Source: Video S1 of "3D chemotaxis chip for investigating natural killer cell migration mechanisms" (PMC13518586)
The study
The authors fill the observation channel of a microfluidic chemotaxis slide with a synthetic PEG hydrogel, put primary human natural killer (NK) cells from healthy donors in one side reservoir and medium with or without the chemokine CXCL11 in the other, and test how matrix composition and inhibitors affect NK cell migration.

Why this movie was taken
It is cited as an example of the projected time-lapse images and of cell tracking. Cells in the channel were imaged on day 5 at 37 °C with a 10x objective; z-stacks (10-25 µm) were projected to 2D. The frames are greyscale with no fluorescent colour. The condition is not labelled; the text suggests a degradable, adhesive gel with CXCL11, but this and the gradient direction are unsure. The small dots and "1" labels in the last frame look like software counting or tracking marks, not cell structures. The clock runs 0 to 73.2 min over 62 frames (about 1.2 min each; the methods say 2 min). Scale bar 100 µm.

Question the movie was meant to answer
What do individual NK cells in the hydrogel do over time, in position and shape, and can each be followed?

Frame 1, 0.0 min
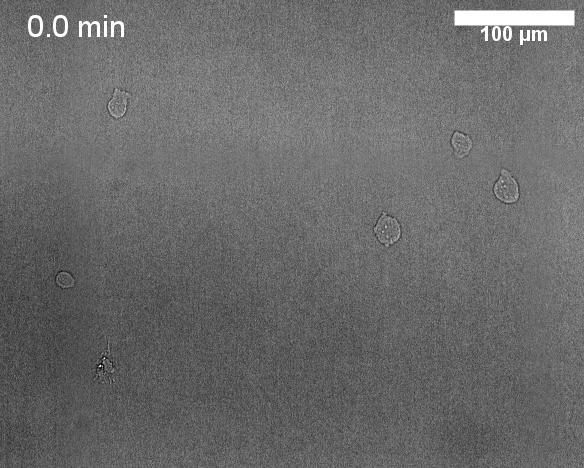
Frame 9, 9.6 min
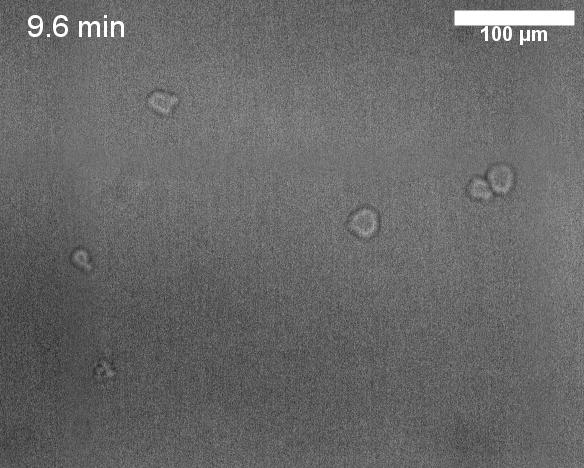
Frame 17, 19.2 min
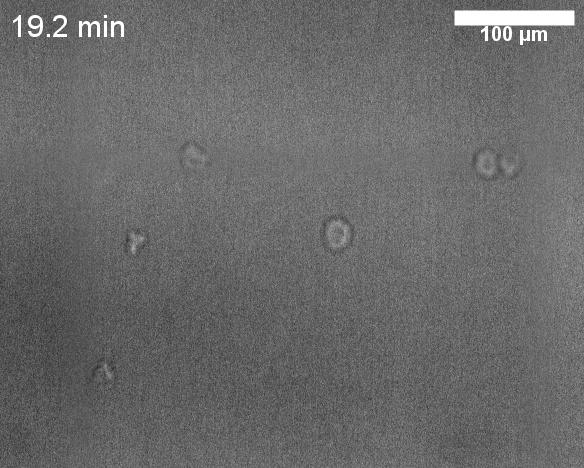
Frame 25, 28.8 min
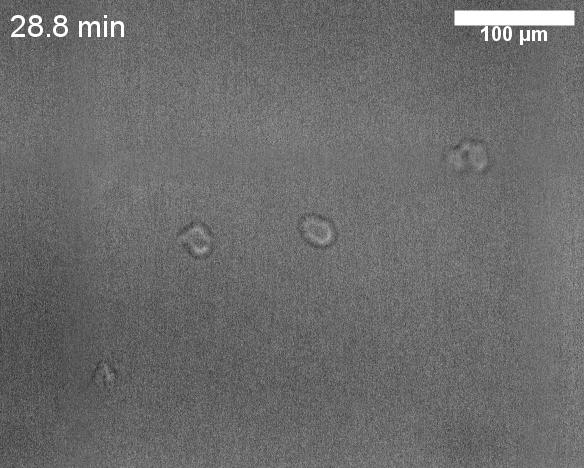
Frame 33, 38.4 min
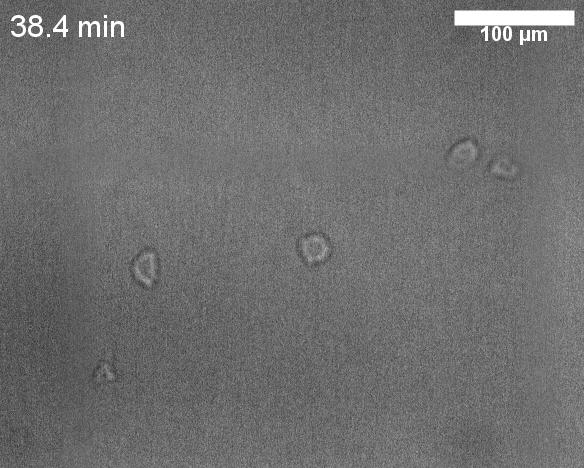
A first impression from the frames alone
The pair appears to return along the small cell's own outbound corridor, about three times faster. Frames: the small cell goes out sideways from its start over about 16 min at roughly 3-4 µm/min, turns up to meet the larger cell, and later both come back down that way. Return positions lie about 10-16 µm from the outbound ones, less than or near a cell width. Near 45.6 min the small cell is within a few µm of its 0 min position, now moving at about 10 µm/min with the larger cell following. The notes suggest a shared looser path but do not connect it to this cell's earlier route. Established: in a degradable or deformable gel a migrating cell can leave a passable track. Inference: reuse of a self-made tunnel would explain both the retracing and the higher speed, and would let one NK cell open the way for another. The position estimates are by eye, and the projection hides depth.

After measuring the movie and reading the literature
Immune cell pair returns beside its outward path
In one event, a small natural killer cell met a larger one and both came back to where the small cell had started, running mostly about a cell width beside its earlier path. There is no sign of a reused tunnel, and the claimed threefold speed-up depends on which stretches are compared.

The tests that would decide tunnel reuse, namely 3D tracks, a labelled gel and a non-degradable or inhibitor movie, cannot be run here. This is one event in one recording: Video2 is the same recording at wider view.

What is seen is a small natural killer cell that wanders sideways, turns up, meets a larger cell at about 25 min, and then travels back with it. The small cell ends within 2-4 µm of earlier positions. The return lies on average 11-13 µm from the outbound path, about the distance the first reader gave.

Whether that is the same corridor is another matter. Soon after contact, in frames 25-26, the pair overlaps the old track by at most 8%. Later overlap is 26-52%, and since the small cell is about two fifths of the pair, this cannot tell whether that cell was inside its track. After the cells separate, the small one lies clearly on its old track in 2 of 4 frames; the larger overlaps it by 0-41%, depending on mask and drift settings. A tunnel opened by one cell for the other should hold both, and the larger cell is mainly outside.

Chance tests are mixed. Only 7% of rotations fit as well, so the heading is somewhat notable. Shuffled steps between the same ends are closer than the real path in 92% of cases, or 64-78% at the median with position error and drift. On the last leg alone this reverses to 16%, which leans toward retracing but rests on four steps. The vacated path shows no detectable wake, though visible debris is detected; a channel matching the gel optically could be missed.

The speed-up is about threefold only when a fast last leg (11 µm/min) is set against an outbound rate that includes pauses and turns (3.5). In equal windows the outbound cell reached 7-9.6 µm/min, and the pair averaged about 6. NK cells commonly switch between low and high motility (PMC3945532).

The source passages and legends read report no retracing; images of Figure 2 could not be opened. The supplement shows cells at several depths, so a projected overlap need not be real contact with an old path. Own-footprint reuse with faster movement is known on patterned surfaces (PMC8257581).

I favour (70%) a chance, heading- or contact-related turn back, an inference. Tunnel reuse by the small cell alone near the end stays possible at about 10%; opening the way for the partner is not supported.

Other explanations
1) Reuse of a self-made tunnel. For: S at frames 38-39 (2 of 4 separable frames robust), its fastest leg, the 16% shuffle result on that leg, the 7% rotation result; the paper saw no infiltration in non-degradable gel. Against: early return off the track, L mainly outside, similar speed elsewhere, no wake. About 10%, and only for S near the end.

2) A pre-existing loose zone or gel-glass interface. For: the movie's step means of 2.5-6.9 µm/min for C, R1, S and L (about 1.5-4 with a 2 min clock) reach above the paper's 0.4-2.4 averages and, with the shown clock, above most of the donor 8 points in Figure S1; a review notes gel-glass interfaces have been used as tracks; L later climbs a static granular column. Against: cells occur at several depths; no gel or z signal here. About 15%.

3) Drift or identity swap. Drift is mostly 0-5 µm after frame 10 and raises overlap only modestly. A swap is unlikely, as S remains smaller before and after contact. About 5%.

4) Different depths: untestable in a projection and would further weaken rival 1.

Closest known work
Nearest paper opened: PMC8257581 (passages). Cells (MDCK in the passages read) on 1D and 2D micropatterns leave long-lived footprints, revisit them and move faster on conditioned surfaces. Same idea of own-path reuse with higher speed; differs in cell type, adhesive surface, many cells and a direct test of the footprint. Left as new if true: the same in NK cells in a 3D degradable gel, which this movie does not show.
PMC12852335 (opened, passages): review; preformed paths guide 3D migration; no NK retracing in the passages.
PMC3945532 (opened, passages): human NK cells alternate between low and high motility in microwells; accounts for speed changes without tunnels.
PMC7568558 (opened, passages): NK migration in collagen and carbomer; no tunnel reuse in the passages.
PMC10980809 and PMC8416057 (search abstracts only): engineered microinterfaces speed migration; matrix porosity and stiffness affect CTL speed.
The searches found no direct NK or T-cell match.

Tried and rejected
My first version said L was outside S's footprint (0-0.08 overlap) and treated low pair overlap as evidence S was too. Varying mask threshold and drift gave L up to 0.41, and S is only about 0.4 of the pair's area, so both statements were narrowed. The 92% shuffle result fell to a median of 64-78% with jitter and drift, and reversed to 16% on the last leg; from frames 30 and 31 it is 88% and 78%. Mirrored rotation null: 0% as close. Wake test null. First drift script failed and was rerun. Debris centroid drift of 5.8 µm was replaced by registration because the debris changes appearance. Automatic Video2 track E (jumps) and merged tracks not used for speeds. Needed but impossible here: 3D tracks, labelled gel, non-degradable or inhibitor movies, independent repeats.

